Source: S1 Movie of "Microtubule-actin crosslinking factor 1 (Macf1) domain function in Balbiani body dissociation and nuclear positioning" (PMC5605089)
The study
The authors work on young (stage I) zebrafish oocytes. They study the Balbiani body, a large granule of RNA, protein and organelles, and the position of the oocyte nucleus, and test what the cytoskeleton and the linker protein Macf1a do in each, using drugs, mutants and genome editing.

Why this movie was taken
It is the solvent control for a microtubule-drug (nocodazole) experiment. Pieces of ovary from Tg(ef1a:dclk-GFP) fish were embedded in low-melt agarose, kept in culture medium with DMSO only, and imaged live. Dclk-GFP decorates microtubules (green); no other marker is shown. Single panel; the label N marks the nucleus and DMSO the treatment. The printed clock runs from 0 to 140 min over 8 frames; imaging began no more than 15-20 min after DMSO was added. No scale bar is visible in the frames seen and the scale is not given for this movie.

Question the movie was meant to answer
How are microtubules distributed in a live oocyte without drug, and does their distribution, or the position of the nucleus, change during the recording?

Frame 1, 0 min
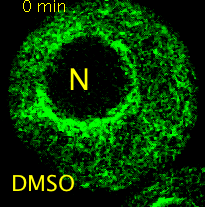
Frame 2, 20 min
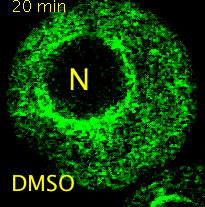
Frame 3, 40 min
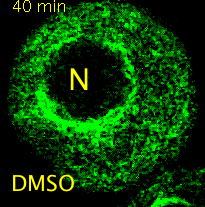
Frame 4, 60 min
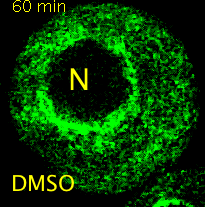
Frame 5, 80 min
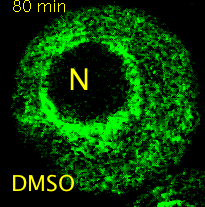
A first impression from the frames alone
The oocyte builds up perinuclear microtubules on one side without drug. Seen: Dclk-GFP on this stretch of envelope goes from a beaded line at 0-40 min to a full strip by 80 min, and by 120-140 min to a strip more than twice its starting width. The thick band changes little and the cytoplasm farther out stays about level. Known: the envelope can nucleate or capture microtubules in several cell types. Inference: the solvent-treated oocyte may be recruiting or bundling microtubules at the nuclear surface, so the baseline for the nocodazole comparison is not fully static. A changing section through a slightly smaller nuclear profile, a response to dissection and agarose culture, or stabilisation by Dclk itself could contribute. A one-sided gain is harder to explain by uniform focus drift, but tilt could still do it.

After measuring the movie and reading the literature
Microtubule signal thickens around nucleus without drug
In one drug-free young fish egg cell the microtubule marker close to the nucleus grew by roughly a quarter over 140 minutes, around most of the nucleus rather than on one side, but the nucleus also looked slightly smaller and a small change in viewing depth cannot be ruled out.

A growing fish oocyte carries a microtubule mesh that is denser around its nucleus. The question was whether it builds up on one side in a cell given only solvent. The answer rests on one oocyte in one plane; without a z-stack, a second oocyte or another marker, the cause cannot be settled.

Something changes in that cell. On the stretch named by the reader, the width above a fixed brightness rises from about 7 to 13 px, but the half-maximum width only from 9.5 to 11.5 px. Late against early frames, the right arc gains 26% while outer cytoplasm beside it stays level. One-sidedness fails: the bottom gains 16% and the top 19%, only the left gap is flat, and relative to outer cytoplasm 23 of 30 angular blocks gain. The thick band looked constant partly because it is saturated.

S2 is the same oocyte in the mitochondrial channel and gives evidence in both directions. Mitochondrial threads are still recognisable everywhere at 140 min, and those around the nucleus keep their radius within a few pixels, while the microtubule edge moves inward past some of them. That argues against a large section shift. But mitochondria brighten most on the right, and near-nuclear microtubule gain follows this brightening around the nucleus (rho 0.63), as a tilt might produce. On the other side, outer microtubule signal does not share the rise, and the near-to-far microtubule contrast, up 19% on average, is independent of mitochondrial brightening (rho 0.04), while mitochondria show no such contrast change (1.03). Tilt is weakened, not removed.

The nuclear profile shrinks slightly, as it does under nocodazole, where the microtubule line vanishes. Part of the thickening is therefore signal in space left by the nucleus; a 22% gain remains in a fixed ring outside the starting edge. Measured from the moving edge, however, no trend appears, and a sliver of a second oocyte is flat from 20 min on.

I favour modest accumulation beside the nucleus in culture, at about 45%. Nucleation, capture and bundling are untested. Dclk itself may contribute, since its overexpression makes microtubule asters in zebrafish embryos.

The paper prints the effect without remark: Fig 4L and L' show a thicker ring at 120 min, and a mirrored overlay indicates the same oocyte. The text reports only perinuclear enrichment. What is left is a caution about the control baseline and a weak lead.

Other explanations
1. Tilt, depth or focus change: about 25% as main cause. For: right-side mitochondria brighten most and green gain follows that by angle; no z-stack. Against: filaments remain matched; outer green does not rise, and near/far contrast is independent of the red gain; simple geometry gives about 6% widening.
2. Nuclear shrinkage, with existing perinuclear microtubules filling the vacated rim: about 20% as sole cause. For: profile radius down 6%, widening largely inward, edge-aligned ratio flat, S3 nucleus shrinks too. Against: 1.22 gain in the fixed annulus outside the starting edge.
3. Reporter effect (Dclk stabilising or nucleating microtubules): can act together with the best explanation, perhaps 40% as a contributor. For: dclk2-GFP or DCX overexpression makes yolk asters absent from wild type. Against: different stage; untested here.
4. Display gain, bleaching, bleed-through or stress fluorescence: about 5%. Outer cytoplasm is steady. The saturated-red Balbiani body is no greener than its surroundings (72 vs 96 at the start, 93 vs 99 at the end), although it becomes greener late, and damaged oocytes can show Balbiani-body autofluorescence.
5. Sampling noise: about 5%; trends are monotonic in several sectors, but the sectors share one cell.

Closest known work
NEAREST: PMC5605089 (source, opened in passages): probably the same oocyte, perinuclear enrichment stated, thicker ring at 120 min shown without comment. Left as new: only the measurement of the gain, its spread round the nucleus and its ambiguity.
PMC8904445 (opened in passages): dclk2-GFP or DCX overexpression creates zebrafish yolk microtubule asters that wild types lack unless given Taxol. Same kind of reporter and of effect; differs in stage and site.
PMC4704784 (opened in passages): loose radially symmetric perinuclear microtubules in zebrafish oogonia, denser network at the centrosome at zygotene; earlier stages, no live envelope gain in the passages read.
PMC2924321 (opened in passages): stable microtubules lost at the cortex of macf1 mutants; no perinuclear time course in passages read.
PMC8607826 (opened in passages): Balbiani-body autofluorescence in damaged oocytes, an artefact check.
PMC5640514, PMC7725499, PMC7349303 (not opened, abstracts only): nuclear-envelope microtubule nucleation in muscle and other cells.

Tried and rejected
The edge-aligned octant ratio gave no trend in S1 (right 1.64 to 1.62); its cytoplasm window lies partly inside the band at the bottom, but the null counts against a large effect. Brightness-independent half-max edges also move inward on the right (42.5 to 39.1 px). Fig 4L' as an independent repeat was rejected. Bleed-through as main cause was rejected. The neighbouring oocyte as a second case failed: flat after 20 min, and only an edge fragment. An earlier count of its bright pixels fell from 106 to 54 because it drifts out of the field. One-sided recruitment was rejected.

